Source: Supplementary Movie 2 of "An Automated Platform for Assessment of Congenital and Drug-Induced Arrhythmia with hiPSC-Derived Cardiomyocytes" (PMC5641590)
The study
The authors load cardiomyocytes derived from human induced pluripotent stem cells with a fluorescent voltage dye in 384-well plates, film them on automated microscopes, and measure action potentials with and without drugs.

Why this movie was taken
It is the untreated control for a test of the method on a second microscope (ImageXpress Micro XLS, 10x) with cells made in-house from the normal line SCVI15, at about day 28 of differentiation. A companion movie shows isoproterenol-treated cells. Single greyscale panel: VoltageFluor2.1.Cl, a dye that sits in the plasma membrane and gets brighter when the membrane depolarises. Recorded at 100 Hz (10 ms per acquired frame) and played back in real time; about half the frames in the file are repeats, so the interval between file frames is uncertain. No scale bar or clock.

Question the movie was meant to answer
How do dye brightness and the cells themselves behave over time without drug, and is the behaviour the same across the field?

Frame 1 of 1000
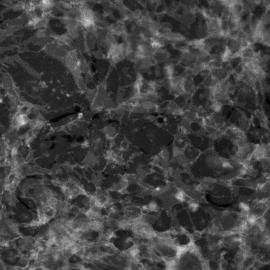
These are human cardiomyocytes made from iPS cells, about four weeks into differentiation and packed into a nearly continuous sheet. Cells at this stage are usually immature and fire spontaneously: inward currents, including the pacemaker current and calcium entry, bring the membrane to threshold, sodium and calcium channels drive the upstroke, calcium current sustains the plateau, and potassium channels repolarise it. Gap junctions normally pass each action potential to neighbours, and the calcium that enters triggers release from internal stores, so contraction follows the voltage by tens of milliseconds. VoltageFluor2.1.Cl sits in the plasma membrane and brightens on depolarisation, so without drug the movie should show the intrinsic rate, the action potential shape and how well the sheet fires together.

One frame cannot say whether these cells are resting or depolarised, because voltage is read from change over time. The dye outlines cell borders and thin processes and is strongest where membrane is probably folded or cells overlap, while broad, flat cells and rounded profiles stay dim. That patchwork most likely reflects membrane amount, focus and loading rather than voltage. The dim, spread cells may be non-myocytes or simply thin myocytes; whether they brighten or are only pulled by neighbours should help tell.

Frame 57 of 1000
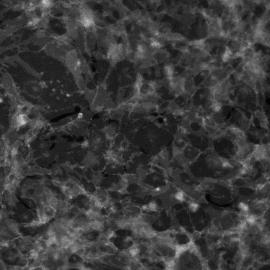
The sheet has fired and is now about three-quarters repolarised. Frame 1 caught the previous action potential already falling: VoltageFluor reached its lowest by about frame 13, crept up by about 12% of a full action potential until 43, then jumped to its peak by 47. Bleaching cannot explain that recovery. The slow rise is probably diastolic depolarisation, the inward drift that carries pacing cells to threshold (PMC8245366). Successive repolarisations lie about 52 file frames apart, a spontaneous rhythm with no drug present.

The upstroke is caught in transit at 45: cells across most of the field have fired, while the flat, dotted cells and their neighbours on that side lag. The action potential therefore sweeps toward them and crosses the field within about two frames, as expected of fast gap-junction conduction.

Membranes, especially among the rounded cells in the lower left, are still displaced at 57, so contraction is outlasting most of the voltage signal. The broad, dim cells brighten by roughly a quarter of their own resting level, against about 29% for typical membrane. Dye-poor gaps rise as much, so light spilled from neighbours could explain it and their identity stays open.

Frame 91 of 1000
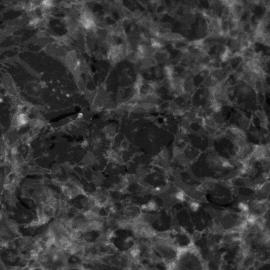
The sheet is in late diastole, with its cells mechanically relaxed and the membrane already drifting back toward threshold. VoltageFluor finishes falling by about 61, is lowest at 63 to 69, then climbs slowly across the field; by 91 it has regained about a tenth of an action potential's amplitude. This is probably diastolic depolarisation, in which pacemaker and other inward currents slowly outweigh potassium current. Since movement has ended before most of the rise, contraction cannot be causing it. The roughly 52 frame rhythm puts the next upstroke a few frames after this one.

The rounded cells and thin processes of the lower left are still displaced at 57 and slide back to their resting positions by about 70, after the voltage is low. That fits relaxation as calcium is pumped into stores and extruded. The flat, dotted cells in the upper left move less than half as far. Uneven attachment or myocyte content could explain why movement differs across the sheet.

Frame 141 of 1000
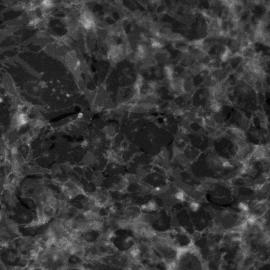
The sheet has fired once more, repolarised, relaxed and begun its next slow depolarisation. VoltageFluor keeps climbing from 91 to 97, peaks at 99, is half down by 108, lowest by about 115, and has crept up again by 141. At 97 only cells along the edge opposite the flat, dotted cells have begun their upstroke; two frames later the whole field is bright. The wave therefore enters from the same side as in the previous beat and crosses very fast, again fitting electrical coupling.

This upstroke follows the last by about 54 file frames. The upstroke takes two to four frames and the fall more than ten, as expected if sodium and calcium currents depolarise the membrane quickly while calcium current fades and potassium currents repolarise it more gradually. Diastole fills about three-quarters of the cycle.

The rounded lower-left cells start to move within a few frames of the upstroke, are displaced most as voltage falls, and are back by about 120. The broad, dim cells brighten weakly, still leaving their identity open.

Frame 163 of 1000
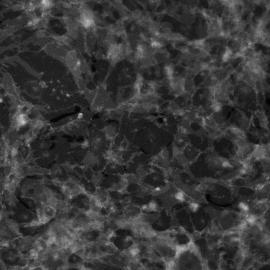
The sheet has fired its next spontaneous action potential and is nearly repolarised, with the cells still contracted. VoltageFluor drifts upward through late diastole to 149, is at its peak by 151, remains near 88% of its rise at 155 and two-thirds at 159, then drops to about 15% by 163. The action potential therefore slopes down gently and falls steeply at the end, as expected if a waning calcium current sustains it before potassium currents finish repolarisation, although cell movement may distort the shape. The upstroke takes no more than about two frames.

This beat comes 52 file frames after the last, a little sooner than the previous cycle of about 54. No firing order can be resolved, because the whole upstroke falls between sampled frames.

Dye-rich membranes brighten strongly, while the large dim cell near the centre shows only a small rise. The rounded lower-left cells are still displaced at 163 although the voltage signal has mostly faded, so contraction outlasts the action potential.

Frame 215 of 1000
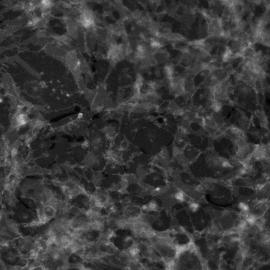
The sheet has completed another full cycle: it relaxed, drifted slowly toward threshold, fired and is again about 80% repolarised, with the cells still contracted. VoltageFluor is lowest near 171, then rises by about 16% of an action potential's amplitude by 201 before jumping to its peak at 203. That slow climb, present in each diastole so far, is probably pacemaker depolarisation and shows that the membrane is not held flat between beats. The interval is 52 file frames again, so spontaneous pacing is steady over these two cycles.

Frames 163 and 215 both fall 13 file frames after an upstroke, and the membranes are displaced by a similar amount in both. Contraction therefore repeats with the same delay in each beat. The lower-left ring-like outline travels with its surroundings; its contrast hardly changes through the cycle, so it gives little evidence of a focus change.

Dye-rich membranes again brighten strongly, while the large dim central cell shows only a small rise.

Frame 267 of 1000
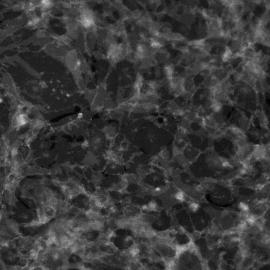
The sheet has gone through another diastole and fired again, and is now about 80% repolarised with its cells still contracted. VoltageFluor is lowest near 225, climbs slowly through diastole to 253, peaks by 255 and is close to its resting level by 267. The upstroke comes 52 file frames after the last, so untreated pacing is regular over three cycles, with no extra or skipped beat. The slow climb probably reflects inward pacemaker currents; the quick late fall suggests that calcium current has largely shut off and potassium currents have pulled the membrane down.

Dye-rich myocyte regions brighten strongly again, while the large dim central cell shows a small rise that spilled light could account for.

Frame 267 falls 13 file frames after its upstroke, the same delay as 215, and the membranes are displaced by a similar amount. The rounded lower-left cells thus repeat their contraction with the same delay after the voltage. The ring-like outline differs little between the two frames.

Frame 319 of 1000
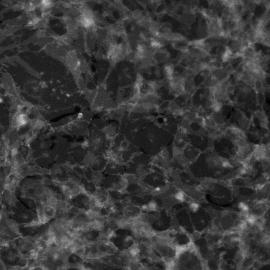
The sheet has relaxed, drifted through another diastole and fired again, and at 319 the cells are more than 80% repolarised but still contracted. VoltageFluor is lowest near 277, rises steadily through 293 and 302, reaches about a fifth of the action potential's height at 305 and peaks by 307. The brightening at 302 is part of a continuous climb, probably pacemaker depolarisation merging into the foot of the upstroke. Six upstrokes from 44 to 306 average about 52 file frames apart, with no skipped or extra beat.

A small, flat, triangular cell left of centre brightens by about a third of its resting level at the beat and fades with the sheet. Flat shape alone therefore does not mark a cell as electrically silent; this one is either a thin myocyte or a cell coupled to myocytes. The large dim central cell rises by only about a fifth, no more than dye-poor gaps do, so its activity remains uncertain.

In the lower left, rounded cells and their processes are almost back in place by 276, when voltage is already low.

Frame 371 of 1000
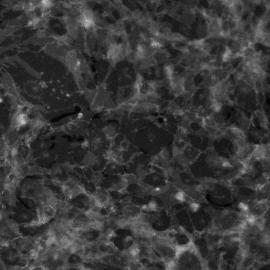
The sheet has relaxed, drifted through another diastole and fired again, and at 371 the membrane is about 85% repolarised. VoltageFluor climbs slowly until 355, as expected of pacemaker depolarisation. At 357 the upstroke is caught in transit: cells along the lower side of the field have completed about 70% of their rise, while those around and above the large dim central cell have barely started. Two frames later the whole sheet is at its peak. The action potential therefore sweeps upward from the lower side, a different route from the first two beats, which reached the flat, dotted cells last. The leading pacemaker site outside the field may have moved, or the wave may now find another path.

The beat comes 51.5 file frames after the last, so the rate is close to steady.

In the lower left, rounded cells and their processes are almost back in place by 328, shortly after repolarisation, as calcium is cleared. The small triangular cell follows the sheet again, while the large dim central cell rises only weakly.

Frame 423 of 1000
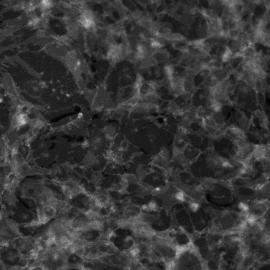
The sheet has finished relaxing, climbed slowly through diastole, fired its next spontaneous action potential and is about 90% repolarised, though its cells are still partly contracted. VoltageFluor rises steadily to 407, most of the field is bright at 409 and the peak comes at 411. At 409 the lower part of the sheet has completed its rise while cells in the upper part lag, so the wave again enters from the lower side.

This cycle lasted about 51 file frames, slightly shorter than the 52 of most earlier ones. A one-frame difference could be chance, but the balance of pacemaker, calcium and potassium currents that sets the rate may be shifting a little. No pause or extra beat is seen.

The lowest resting signal matches earlier diastoles closely, and the upstroke still brightens the sheet strongly, so neither marked dye loss nor light damage is evident. The small triangular cell brightens with its neighbours, while the large dim central cell rises only weakly. The lower-left rounded cells are less displaced at 423 than at 371, since 423 falls slightly later after its upstroke.

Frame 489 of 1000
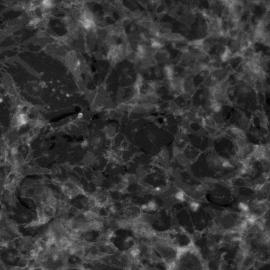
The sheet has fired its next spontaneous action potential, repolarised and relaxed, and at 489 has begun to drift back toward threshold. VoltageFluor climbs slowly to 459, peaks at 461, is half down by 471 and near its lowest by 477; by 489 it is already inching up again, probably as pacemaker currents outweigh potassium current. The upstroke comes about 52 file frames after the last, and the nine beats since 44 average just under 52. The membrane stays clearly depolarised for about 14 frames, leaving over two-thirds of the cycle for recovery, calcium removal and slow depolarisation.

A spiky, process-rich cell near the small triangular one brightens by more than a third and fades in step with the sheet, a stronger fractional response than typical membrane, so it is probably a myocyte or coupled to myocytes.

In the lower left, the rounded cells are displaced from soon after the upstroke, most strongly while voltage falls around 470, and are back in place well before 489. Contraction therefore starts with the action potential and ends a few frames after it.

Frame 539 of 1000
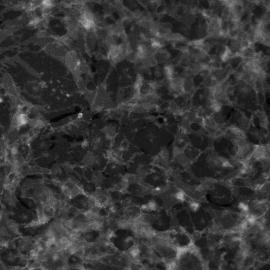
The sheet has completed another cycle and is relaxed early in diastole, with the membrane just starting its slow rise. VoltageFluor climbs gradually to 509, peaks by 513, is half down at 522, near its lowest by 529 and slightly higher by 539. At 511 cells in the lower part of the field have finished their upstroke while those in the upper part lag a little, so the wave still sweeps from the lower side.

The cycle lasted about 50 file frames, the shortest so far against 54 at the start and 52 for most others, so the intrinsic rate may be edging up. The half-way level at 522 fits waning calcium current while potassium currents complete repolarisation.

The small triangular cell and its spiky neighbour rise and fall with the sheet again, while the large dim central cell rises only weakly. In the lower left, the rounded cells are almost back in position by 531 and at rest by 539, contraction giving way to relaxation as calcium is removed. The ring-like outline keeps nearly the same contrast, so it adds little about timing.

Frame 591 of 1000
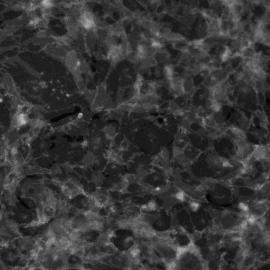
The sheet has completed one more spontaneous cycle, relaxed, and is drifting slowly upward early in diastole. VoltageFluor climbs gradually to 559, and at 561 the upstroke is caught crossing the sheet: cells in the lower third have completed about 86% of their rise, those in the upper third only a quarter. By 563 the whole field is bright. The front is broad and smooth, as expected when gap junctions carry the action potential through a well-coupled sheet, and it keeps the direction of the last few beats. Half of the repolarisation is complete by 573 and the signal is lowest near 580.

The interval is about 51 file frames, so the recent cycles, at 50 to 52, average shorter than the first ones. The action potential is not shorter: its half-width is about 12 frames, against about 11 in the first beats. Any time saved comes from diastole.

The small triangular cell and its spiky neighbour follow the sheet, while the large dim central cell rises only weakly. The lower-left cells are almost back in place by 582, so movement again ends soon after repolarisation.

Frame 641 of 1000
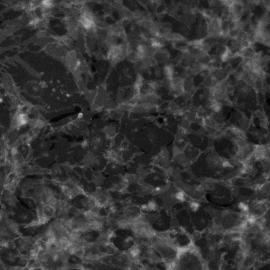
The sheet has climbed through diastole, fired its twelfth action potential since frame 44, relaxed and begun its next slow depolarisation. VoltageFluor rises gradually to 609 and is caught mid-upstroke at 611, with cells in the lower third about 87% risen and those in the upper third about 30%; by 613 the whole sheet is at its peak. The wave therefore still enters from the lower side and crosses within about two frames.

This cycle lasted just under 50 file frames, the first to do so. Since the interval has fallen from 54 and 52 in small steps, the intrinsic rate is probably quickening. The signal falls from about nine-tenths of its height at 616 to about a third at 624, as calcium current wanes and potassium currents dominate, and is near its lowest by 629 to 633.

The small triangular cell and its spiky neighbour again follow the sheet, while the large dim central cell rises only weakly. In the lower left, the rounded cells are still displaced when voltage has mostly faded and have returned to place before 641.

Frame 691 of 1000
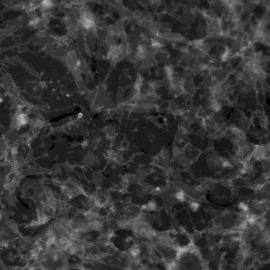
The sheet has completed its thirteenth action potential since frame 44, relaxed, and is again rising slowly early in diastole. VoltageFluor climbs to 659, is caught in mid-upstroke at 661 and peaks at 663. At 661 cells in the lower third have finished depolarising while those in the upper third are only about half-way, so the wave sweeps from the lower side once more. The signal is half down by 673 and lowest near 680.

The cycle lasted 49.5 file frames. Intervals of 54, then 52, then 50 to 52, and now under 50 do not fit a single fixed cycle: the untreated sheet is gradually quickening. The action potential itself is slightly longer than at first, so diastole must be shortening. A steeper slow depolarisation would do that, and the climb before recent upstrokes is indeed somewhat steeper than before the first ones.

The lowest resting brightness is almost unchanged and each beat remains strong. The small triangular cell and its spiky neighbour again follow the sheet, and the large dim central cell rises only weakly. The lower-left cells are still displaced at 674 as voltage falls, then return to place.

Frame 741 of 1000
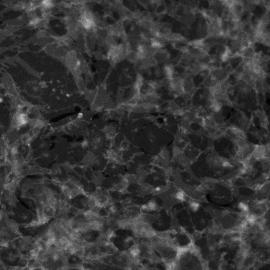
The sheet has fired its fourteenth action potential since frame 44, relaxed, and is drifting up again in early diastole. VoltageFluor climbs slowly to 709, reaches its peak by 711, is half down by 722, close to baseline by 725 and lowest near 730, then rises slightly by 741. The climb is probably pacemaker depolarisation bringing the membrane back toward threshold.

The interval is about 50 file frames, like the previous two and clearly shorter than the 52 to 54 of the first cycles, so the quickening holds. The action potential's half-width is about 12 frames, no shorter than before; the shorter cycle therefore comes out of diastole. Warming, the excitation light or altered calcium handling could each steepen the slow depolarisation, and the movie does not separate them.

Dye-rich membranes rise together within two frames here, too fast to show a firing order. The small triangular cell and its spiky neighbour follow the sheet, and the large dim central cell rises only weakly. The rounded lower-left cells are at rest by 741.

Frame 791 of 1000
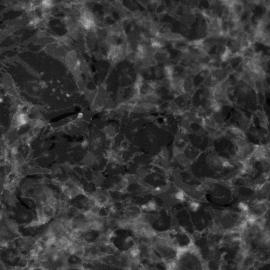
The sheet has fired its fifteenth action potential since frame 44, relaxed and begun its next slow depolarisation. VoltageFluor climbs through diastole to 757. At 759 the upstroke has begun: cells along the lower side have made over 40% of their rise, while most of the upper field is still at the foot. The whole sheet is at its peak by 761, half down by 771 and lowest near 779. The wave still enters from the lower side.

The cycle is again just under 50 file frames, against 52 to 54 at the start, so the intrinsic rate has edged up. Repolarisation has not shortened to allow it; the half-width, about 12 frames, is if anything slightly longer than in the first beats. The slow depolarisation before the upstroke is steeper than at first, which fits faster pacemaking through warming, light exposure or altered calcium handling.

The small triangular cell and spiky neighbour follow the sheet again, while the large dim central cell rises only weakly. Resting brightness is almost unchanged, with no obvious light damage, and the lower-left cells are at rest by 791.

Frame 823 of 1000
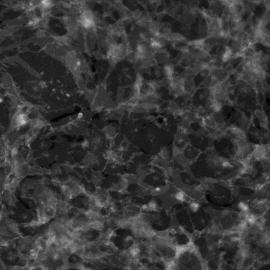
The sheet has ended diastole, fired its sixteenth action potential since frame 44 and almost repolarised, with its cells still contracted. VoltageFluor climbs steadily from 791 to 807, gaining about a sixth of an action potential's height, before jumping to its peak at 809 to 811. This slow rise is probably pacemaker depolarisation. The signal then slopes down to about 75% of its height at 818 and drops to about an eighth by 823, fitting a waning calcium current before potassium currents complete repolarisation.

The cycle lasted about 48 file frames, the shortest so far, so the quickening continues. The action potential keeps a half-width of over 12 frames, slightly longer than in the first beats, so the time is being taken from diastole. An uneven file clock would have to stretch one phase and compress the other, so this is more likely a real change in pacing.

The small triangular cell and its spiky neighbour again follow the sheet; the large dim central cell rises only weakly. The rounded lower-left cells are still displaced at 823, as contraction outlasts voltage.

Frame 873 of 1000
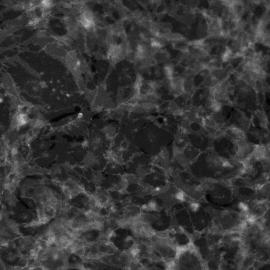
The sheet has rested through another diastole, fired its seventeenth action potential since frame 44 and repolarised almost fully, while its cells are still relaxing. VoltageFluor climbs slowly from its lowest near 827 to 855. At 857 the upstroke is caught crossing the field: cells in the lower third have made about three-quarters of their rise, those in the upper third about a quarter. The peak comes at 859, and by 865 the signal is already sloping down, reaching half by 870 and near baseline at 873. The intermediate level around 856 is therefore a travelling upstroke, not late pacemaker depolarisation, and it follows the same direction as other recent beats.

The interval is 49 file frames, so the untreated sheet keeps its quickened pace. Response size is only a little smaller than at the start, with no obvious light damage.

The small triangular cell and its spiky neighbour rise and fall with the sheet, while the large dim central cell rises only weakly. The lower-left cells remain partly displaced at 873, so movement again outlasts the voltage.

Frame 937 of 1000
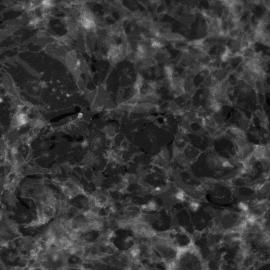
The sheet has relaxed, drifted to threshold, fired its eighteenth action potential since frame 44 and relaxed again, and at 937 its membrane is once more rising slowly. VoltageFluor is lowest near 877 and climbs throughout diastole. At 905 the foot is steepening and cells on the lower side are slightly ahead, so the upstroke has just begun; by 907 the whole sheet is at its peak. The signal is half down by 918 and lowest at 923 to 927. The quick late fall again fits waning calcium current giving way to potassium currents.

The interval is just under 49 file frames, like the previous two and about five shorter than the first cycle. Quickening has therefore persisted, though these last cycles differ too little to say whether it is still progressing.

The lowest resting signal has crept up slightly and the response is several per cent smaller than at the start, but neither suggests obvious damage. The small triangular cell and its spiky neighbour follow the sheet again, while the large dim central cell rises only weakly. The rounded lower-left cells are at rest by 937.

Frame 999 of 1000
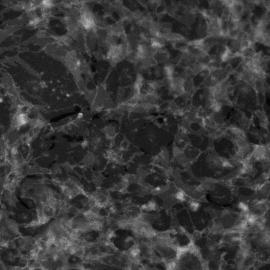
The sheet has fired its nineteenth action potential since frame 44, and the movie ends late in diastole with the next beat due within a few frames. VoltageFluor climbs to 953, peaks at 955, is half down by 966 and lowest near 974, then rises steadily to 999, regaining about 16% of the action potential's height. That final climb is probably pacemaker depolarisation nearing threshold.

The cycle lasted about 48 file frames, against 54 for the first and 52 for the next several, so the untreated sheet has quickened gradually by about a tenth. The action potential has widened slightly, so diastole alone has shortened, and the slow depolarisation has become steeper. Faster pacemaking fits this better than an irregular file clock.

The response is about 8% smaller than at the start, partly because the lowest resting signal has risen slightly; less complete recovery in a shorter diastole could explain this, as could a change in dye.

The rounded lower-left cells are displaced at 968 and back by 978, so contraction outlasts voltage and then relaxes. The triangular and spiky cells fired with the sheet throughout, while the large dim central cell remains unidentified.

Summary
This sheet of iPS-derived cardiomyocytes paces itself. Frame 1 catches the end of one action potential; nineteen more follow, with upstrokes from file frame 44 to 954 and no skipped or extra beat. Between beats VoltageFluor climbs slowly by about 11 to 16% of an action potential's height, probably diastolic depolarisation carried by pacemaker and other inward currents. The upstroke takes two to four frames, the signal slopes down over about ten, probably as calcium current wanes, and potassium currents then repolarise the membrane steeply. Cycles shorten gradually from 54 to 48 file frames, entirely out of diastole. The action potential travels as a fast wave: the first two beats reach the flat, dotted cells last, whereas later ones sweep from the lower side of the field upward. Movement starts within a few frames of the upstroke, reverses direction in places as voltage falls, and ends by about 22 frames, several after repolarisation. Beats per minute cannot be given because the frame interval is uncertain.

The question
Largely answered. Without drug, VoltageFluor rises and falls rhythmically. Response size falls only about 8%, and the lowest resting signal rises slightly, so no rapid dye loss or light damage is evident. The cells beat and relax in place, without visible rounding, detachment or drift. Behaviour is not identical across the field. Cells near the lower side fire about half a file frame before those above, as frames 357, 561, 611, 661 and 857 show. Movement is largest near the lower side and smallest around the large dim central cell, with little among the flat, dotted cells. Fractional dye response varies modestly, mostly from 18 to 38%. The sampling is too coarse and the scale unknown, so conduction velocity, true action potential duration and true rate cannot be given.

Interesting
First, pacing quickens by about 10% while the action potential widens slightly and the slow depolarisation steepens. A faulty file clock would not shorten one phase and lengthen the other, so I am fairly confident the change is biological. Warming, excitation light or changing calcium handling could cause it. The isoproterenol companion runs faster, as expected since isoproterenol speeds such cells by steepening diastolic depolarisation (PMC8245366). It also shortens from 31 to about 29 file frames, which hints at a shared recording effect. Recordings at fixed temperature and lower light dose would test this.

Second, the wave changes its route. Beats near 44 and 98 enter from the side opposite the flat, dotted cells; by 357, and probably by about 306, the wave enters from the lower side. A shift of the leading pacemaker, or a changed path outside the field, could explain it. The differently shaped fronts argue against a camera readout effect. I am confident of the directions, less so of the cause. Faster imaging of the whole well would show the source.

Third, movement begins early, reverses, and outlasts voltage. In other iPS-cardiomyocyte sheets contraction starts at several sites although excitation spreads one way (PMC7511828), so neighbours pulling at different times could explain the reversal. Motion can distort optical repolarisation (PMC10487143); blebbistatin would separate the two.

Fourth, the large dim central cell brightens by about a fifth on each beat, against 29% for typical membrane and a third for the small triangular cell. Dye-poor gaps rise as much, so spilled light may explain it. Troponin and connexin-43 staining or patch clamp would decide.

